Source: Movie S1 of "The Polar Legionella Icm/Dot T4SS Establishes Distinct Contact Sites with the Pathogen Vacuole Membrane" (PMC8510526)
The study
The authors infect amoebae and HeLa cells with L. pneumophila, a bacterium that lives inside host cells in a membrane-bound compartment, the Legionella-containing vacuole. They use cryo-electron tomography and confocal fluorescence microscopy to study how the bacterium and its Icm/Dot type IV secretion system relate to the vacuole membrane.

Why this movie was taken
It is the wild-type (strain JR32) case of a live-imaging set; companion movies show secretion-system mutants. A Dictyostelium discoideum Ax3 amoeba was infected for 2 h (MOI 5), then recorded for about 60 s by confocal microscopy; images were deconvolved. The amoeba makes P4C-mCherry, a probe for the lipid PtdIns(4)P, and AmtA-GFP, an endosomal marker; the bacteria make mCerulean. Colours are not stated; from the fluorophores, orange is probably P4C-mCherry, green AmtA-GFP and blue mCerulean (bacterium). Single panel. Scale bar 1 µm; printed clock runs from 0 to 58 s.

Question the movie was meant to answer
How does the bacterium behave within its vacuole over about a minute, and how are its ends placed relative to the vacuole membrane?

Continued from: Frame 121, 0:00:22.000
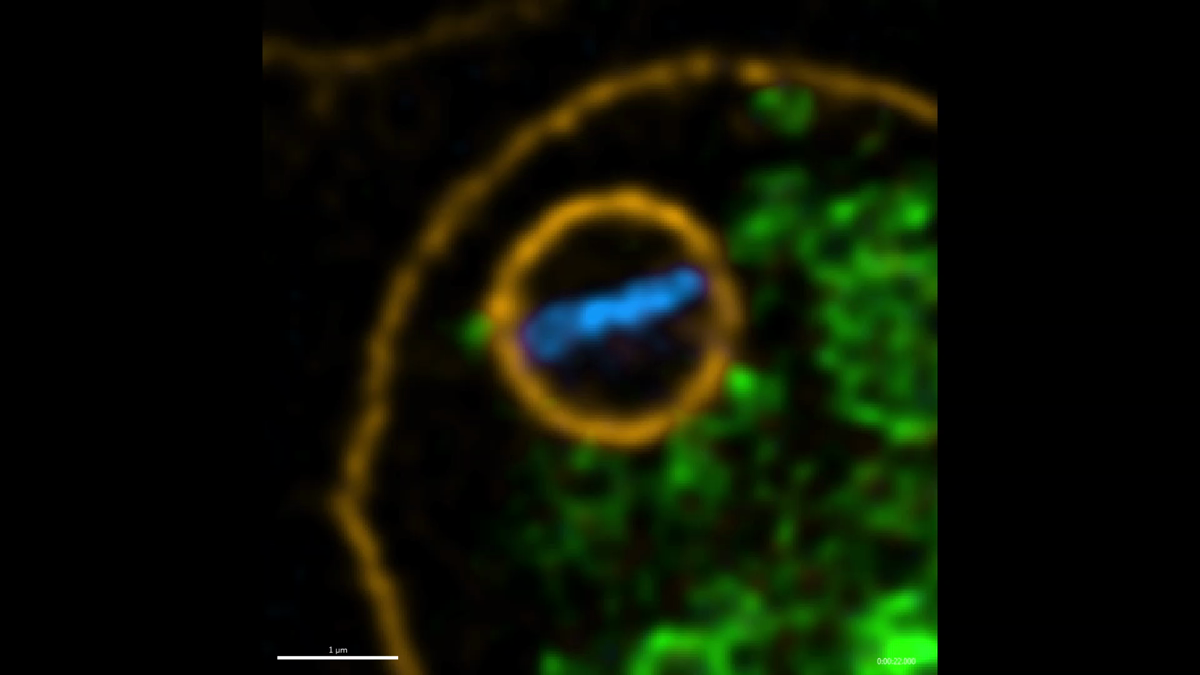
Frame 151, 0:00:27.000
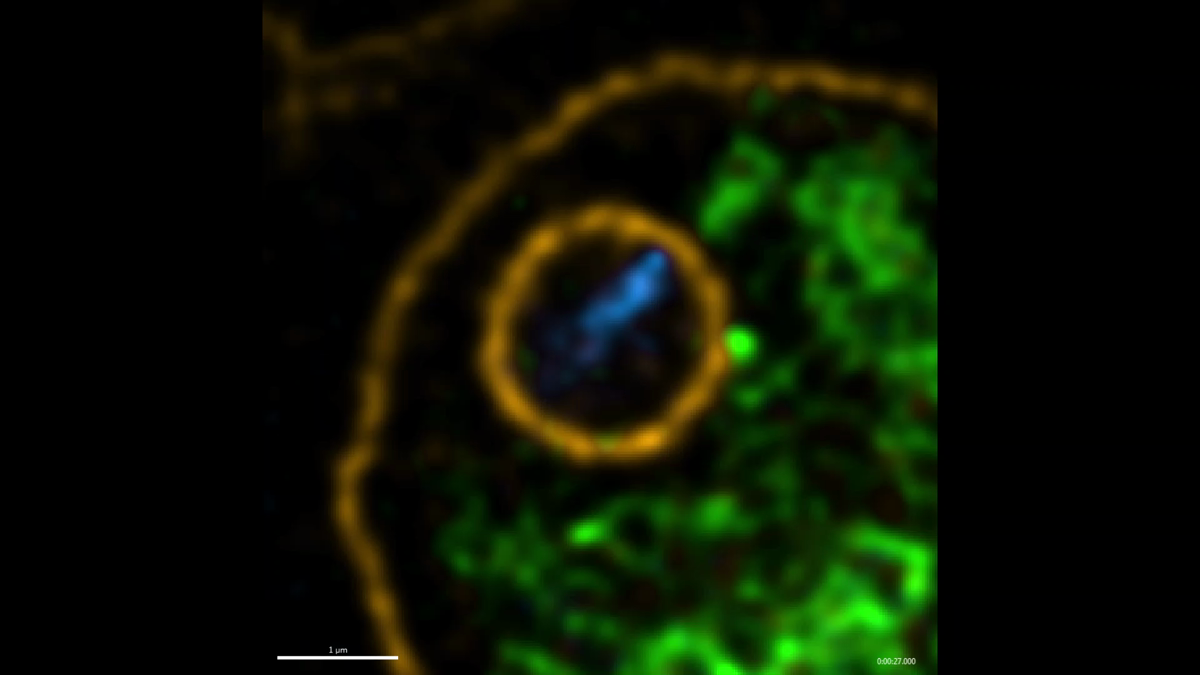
The vacuole and its bacterium appear to roll together again, now partly out of the focal plane. The rod holds its angle from 22 to 24 s with both poles at the membrane. From 25 s its plasma membrane-facing half dims, as the P4C swelling and AmtA-positive endosome beside that pole also fade. Joint loss suggests tilting of the whole vacuole rather than local detachment, though contact at this pole is now uncertain.

Between 26 and 27 s the rod's long axis swings about 20°, and the inward AmtA endosome moves a similar angle around the ring in the same direction. The inward pole stays close to the membrane. This strengthens coupled rolling, but still cannot separate polar tethering from wedging.

The P4C swelling was clear again at 23–24 s, so its flattening at 22 s was probably not merging. The inward endosome becomes diffuse, then compact at the ring, by refocusing or replacement; AmtA has not spread.

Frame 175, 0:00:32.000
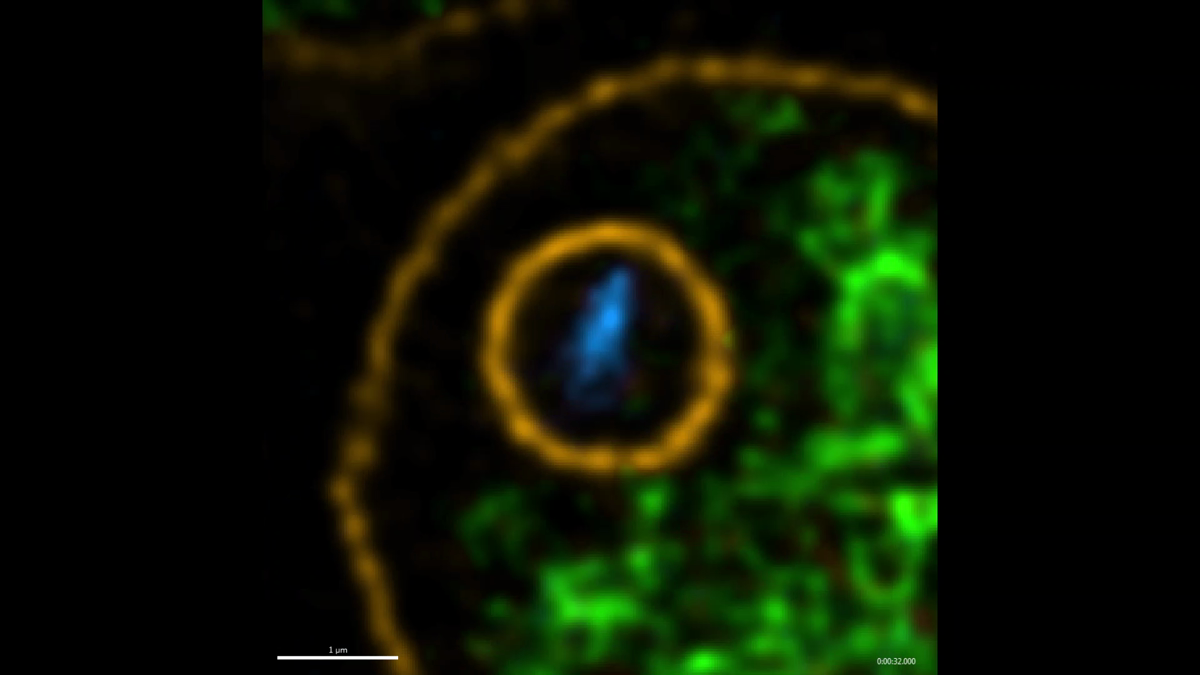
The bacterium makes its fastest swing so far, but whether the vacuole rolls with it at first cannot be read. Its long axis turns nearly 40° between 27 and 28 s, then almost 20° more by 29 s, before swinging back about 30° by 32 s. The visible rod is short throughout, so it is steeply tilted and much of the movement is out of plane. In the first second the membrane landmarks fail: the inward AmtA endosome disappears, and one faint AmtA spot on the ring opposite the brighter pole becomes two, one near the old position and one about 20° farther round. The bacterium may pivot inside, or the vacuole may roll and bring new membrane into the plane. After that, a spot on the ring moves round and back with the rod to 31 s, at about its angle, which again favours shared rolling.

The brighter pole stays at the membrane until 31 s, overlapping P4C at 29 s, which fits a polar tether. By 32 s dark gaps separate both ends from the ring, from tilt or true release.

The inward AmtA endosome does not return, through undocking or rolling out of view. AmtA has not spread around the P4C-rich ring.

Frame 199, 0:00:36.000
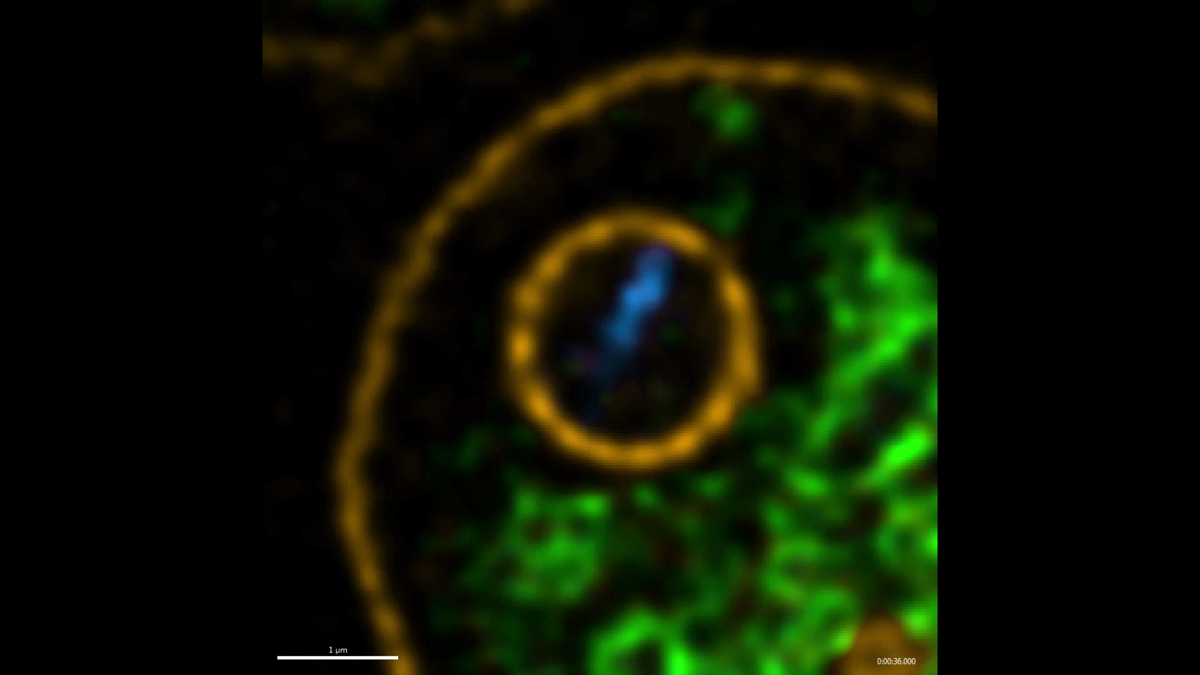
The bacterium brings one pole back to the vacuole membrane after the apparent gap at 32 s, so that gap was brief or due to tilt. The brighter pole closes on the P4C ring step by step, from about 0.25 to 0.1 µm, and reaches it by 35–36 s, while the opposite half fades to a faint trail. The visible rod is now only about 0.9 µm long in a vacuole 1.9 µm across, but it filled the lumen earlier, so it is probably tilted and its far pole may touch membrane out of the plane. This posture therefore cannot separate attachment at one pole from a wedged fit.

The axis leans about 8° one way, then swings roughly 18° back after 34 s. A tiny AmtA spot on the inward ring shifts by a similar angle before disappearing, so some rolling may be shared. That contact lies at a P4C-weak notch at 35 s, and the nearby ring is angular at 36 s, perhaps from endosome docking or cytoskeletal pull; AmtA has not spread.

Deeper in the amoeba, a P4C-positive body comes back into view where one lay in the first seconds, possibly Golgi or another vacuole.

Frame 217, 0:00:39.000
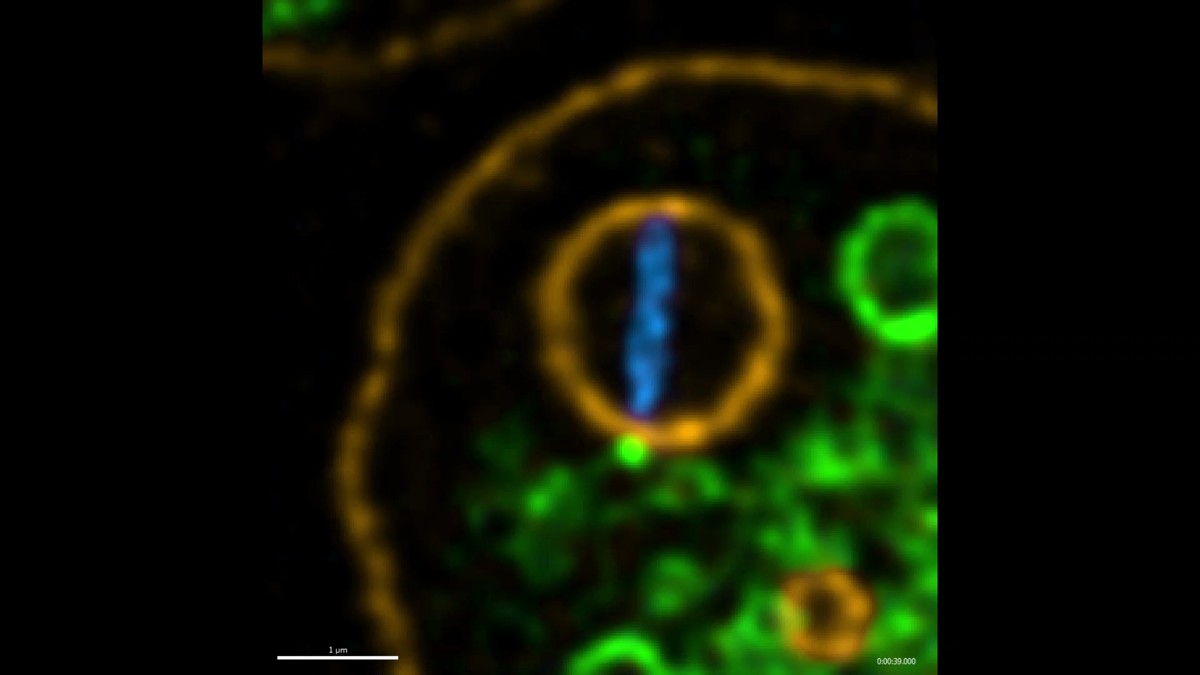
The bacterium again bridges the vacuole, with a pole at the P4C ring on each side. The brighter pole stays against the membrane while the axis turns about 25° over two seconds and then nearly stops. The faded half returns by 38 s, giving a visible rod of about 1.7 µm, so its dimming was probably tilt out of focus. This length nearly equals the lumen's width, so wedging remains possible. The vacuole drifts about 0.3 µm and the bacterium stays in register, which fits polar tethering or a snug fit.

A faint AmtA spot outside the returning pole at 38 s becomes a compact endosome touching the ring at 39 s, by docking or refocusing. Its position opposite the pole may reflect local effector release, but one contact could be chance. AmtA has not spread.

Deeper in the cell, the P4C body resolves into a hollow ring, suggesting a vesicle or vacuole. A nearby AmtA-ringed endosome shows no obvious P4C, underlining the two compartments' distinct membrane identities.

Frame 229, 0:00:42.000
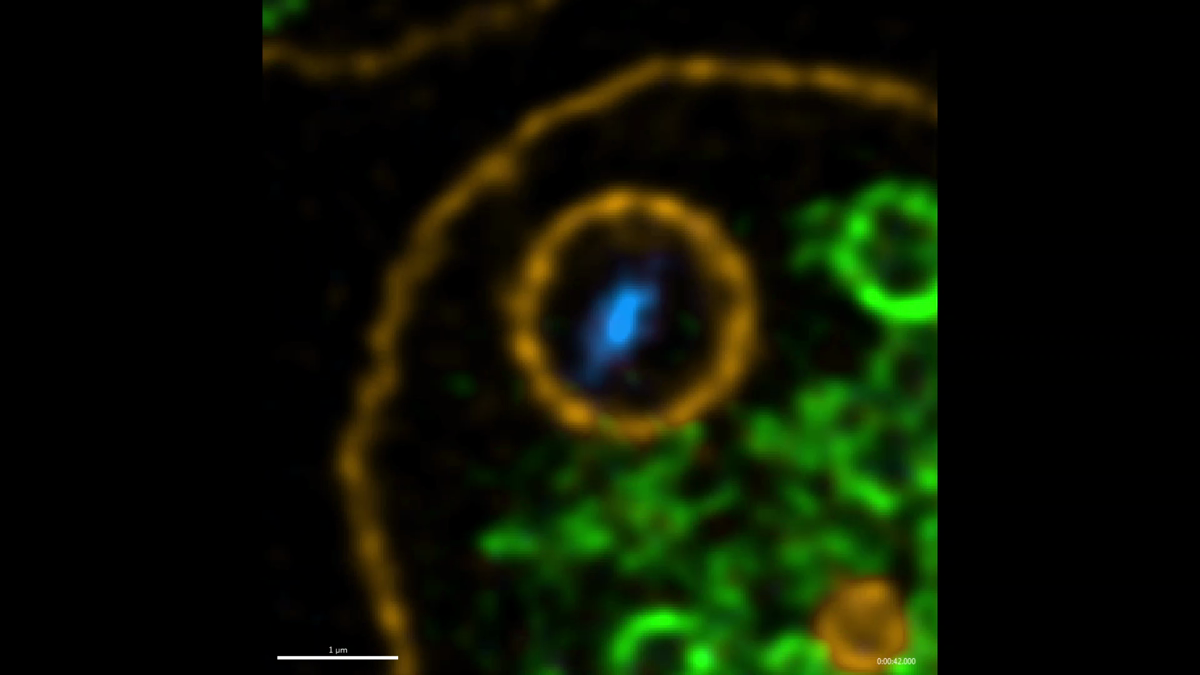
The bacterium is tipping steeply out of the focal plane, so its poles have probably left view rather than let go. The plasma membrane-facing pole withdraws from the P4C ring by 41 s while the inward pole stays close. By 42 s the rod is a bright core about 0.7–0.8 µm long with faint tails, as expected when more of its mCerulean lies along the optical axis. Its in-plane axis also turns about 8° by 41 s, then 17° in the next second.

The vacuole keeps its diameter while drifting about 0.25 µm toward the plasma membrane, and the rod's core stays near its centre. Both poles could therefore touch membrane above and below the plane, whether tethered or wedged; true release is not excluded.

The compact AmtA endosome fades to a trace by 41 s, through undocking or out-of-plane rolling with the pole, so its link to local effector release remains unsupported. At 42 s diffuse AmtA compartments press on a P4C-weak inward stretch without spreading. Deeper in the cell, the P4C ring fills in, probably because the focal plane now grazes that vesicle's cap.

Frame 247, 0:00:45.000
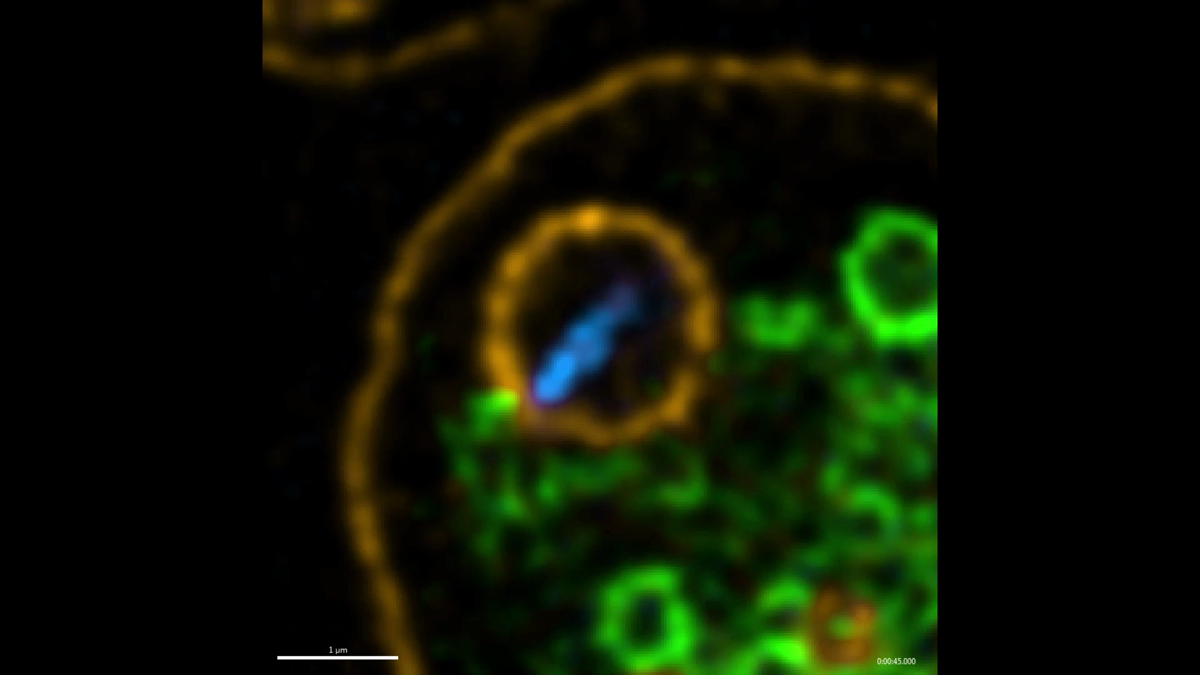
The bacterium tips back toward the focal plane and brings one pole to the vacuole membrane. Its visible body lengthens steadily from about 0.8 to 1.2 µm as its axis turns about 11°, which supports tilt rather than shrinkage at 42 s. The pole on the endosome-rich flank comes just inside the P4C ring by 44 s and overlaps it at 45 s. The other end remains faint and short of the membrane. Attachment at one pole with pivoting would look like this, but so would residual tilt of a rod that still spans the vacuole, and the ring itself narrows slightly, to about 1.8 µm, as if the plane had left the equator. The vacuole drifts about 0.3 µm at an even pace, mostly alongside the plasma membrane, and the bacterium goes with it.

A compact AmtA endosome appears directly outside the contacting pole at 44 s, then brightens against a P4C-weak, angular stretch of ring, which an obliquely cut membrane could also produce. This second coincidence, after 39 s, makes a polar docking site more plausible, though endosomes crowd this flank; AmtA has not spread. The deeper P4C vesicle looks hollow again, supporting the earlier cap explanation.

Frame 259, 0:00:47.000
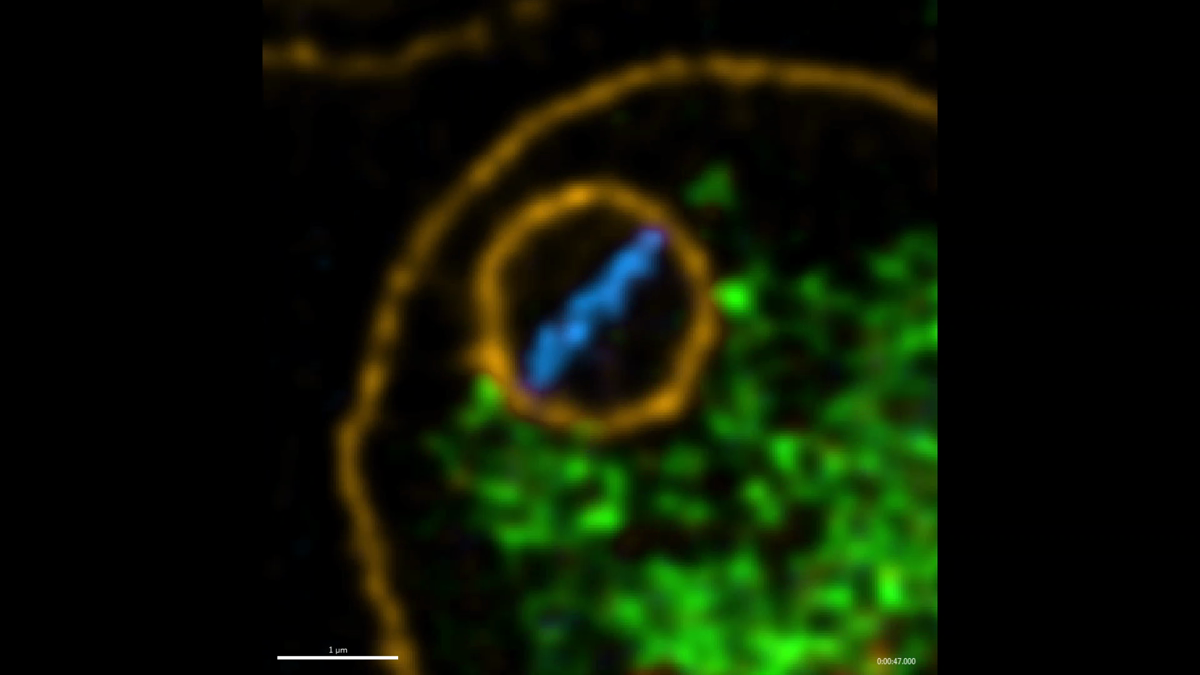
The bacterium levels out and again spans the vacuole with both poles at the membrane. By 46 s its visible length has grown from about 1.2 to 1.8 µm, with the faint end reaching the P4C ring, while the long axis turns only a few degrees. Residual tilt therefore probably hid the second contact at 45 s. The ring also widens again to about 1.9 µm, and the deep P4C vesicle and two large AmtA-ringed endosomes vanish in the same second, so cytoplasmic motion or a focal shift may have helped expose the full rod. Both poles then stay in place to 47 s, by tethering or a snug fit.

The AmtA endosome outside the endosome-rich pole persists but dims, beside a small P4C bulge, supporting brief docking there. A broad AmtA compartment presses on the inward flank at 46 s, replaced by a compact spot at 47 s. This spot lies away from either pole, so docking is not exclusively polar. The P4C-weak stretch has filled in, and AmtA has not spread.

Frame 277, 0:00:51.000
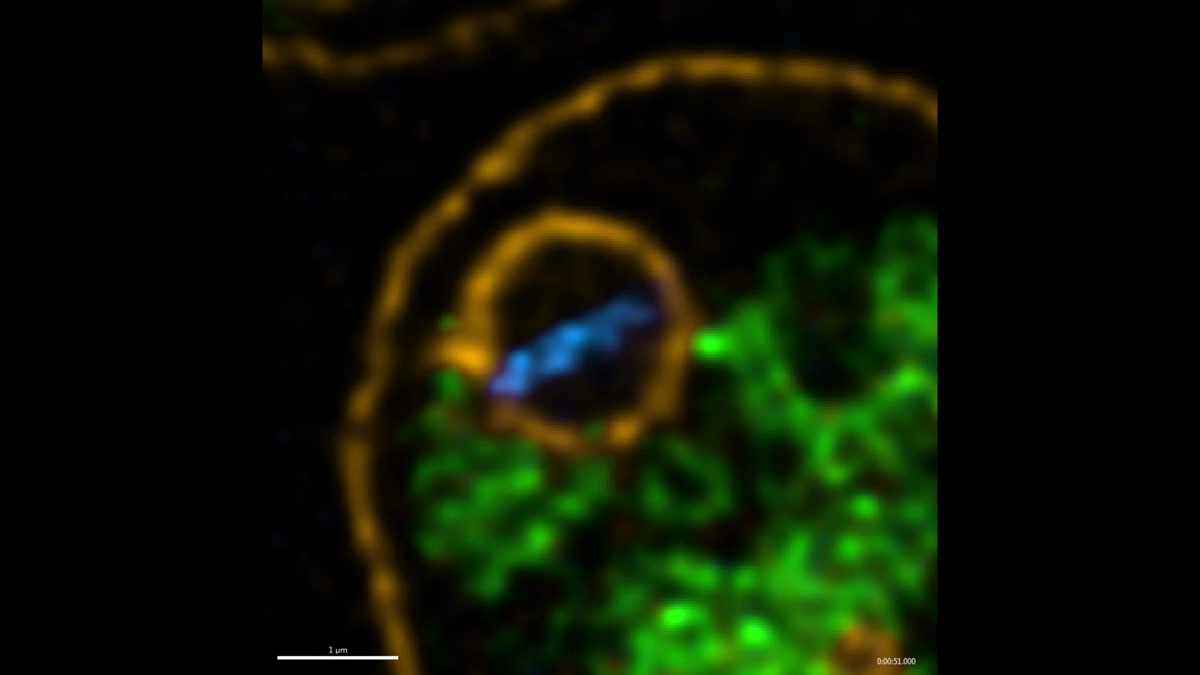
The bacterium swings while keeping both poles close to the vacuole membrane, and most of the turn is shared by the whole vacuole. The rod turns about 20°, mostly between 48 and 49 s. The P4C swelling and the inward AmtA endosome, on opposite flanks, move round in the same direction, by about 19° and 14° after 48 s. The vacuole is therefore probably rolling with its bacterium, as it did earlier; a few degrees of pivoting or sliding cannot be excluded. Meanwhile the vacuole drifts about 0.25 µm and the bacterium stays in register.

By 51 s the endosome-rich pole sits in a P4C-weak break in the ring. The ring narrows from about 1.9 to 1.8 µm, so the imaging plane has probably left the equator and cuts the membrane obliquely there; membrane pressed thin by the pole would look similar. Rupture is not shown. The inward pole dims, probably by tilt.

Beside the break, the P4C swelling becomes a short outward projection next to AmtA, by vesicle docking or membrane pulling. The inward endosome stretches at 49 s, then is compact at the ring by 51 s, adjoining a larger AmtA compartment. This supports sustained docking under tension, but AmtA has not spread.

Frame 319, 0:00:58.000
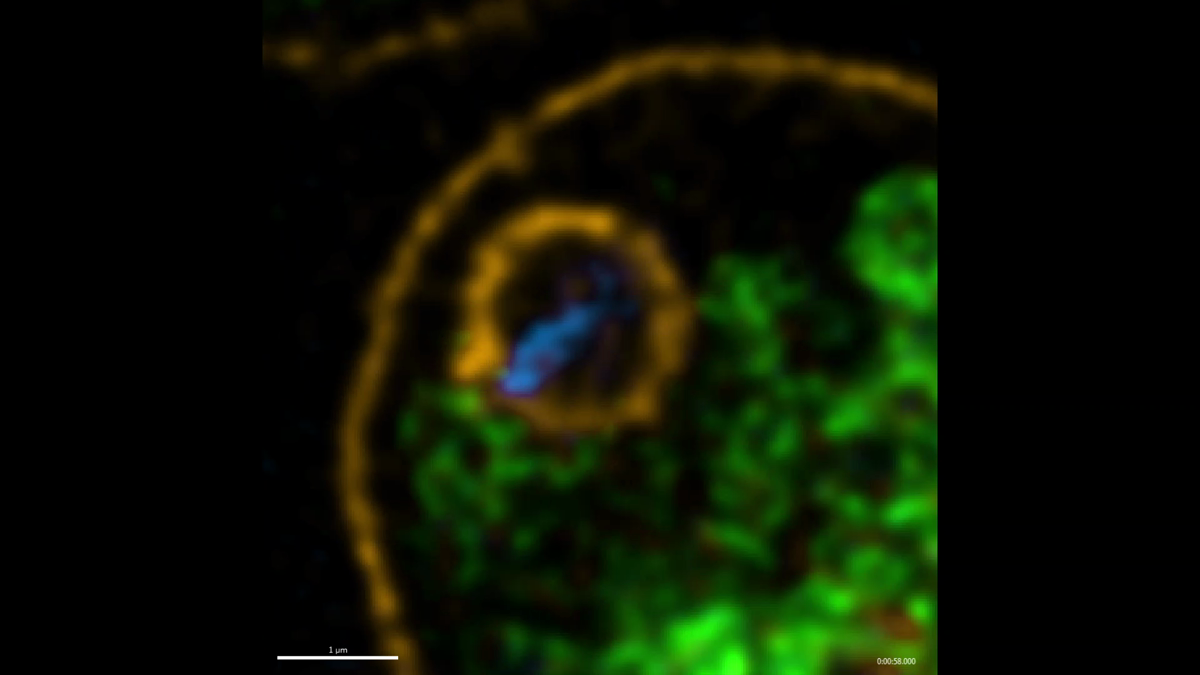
The bacterium makes small swings with one pole held at the vacuole membrane, and the vacuole appears to make most of each swing with it. From 51 to 53 s the long axis turns about 15°, then returns by about 6° by 55 s and holds to 56 s. The P4C swelling and the inward AmtA endosome shift round the ring together, by roughly 10° and back. Throughout, the endosome-rich pole stays in the P4C-weak break, a nearly constant 0.3–0.4 µm from the swelling. A pole attached to that patch of membrane explains this well; pressure from the snug lumen could still hold it, and slight pivoting about the pole may add a few degrees.

The inward pole meets the ring again at 55–56 s. By 58 s that half fades while the ring dims and narrows to about 1.7 µm, so tilt or a focal shift probably hides the contact. The break persists for seven seconds without visible AmtA entry or vacuole collapse, arguing against rupture.

The P4C swelling repeatedly lengthens and rounds up without detaching. The inward AmtA endosome stays at its site until 57 s, then only faint contact remains; AmtA never visibly spreads. Over the minute, polar contact thus looks recurrent, but this movie alone cannot show whether it requires Icm/Dot.

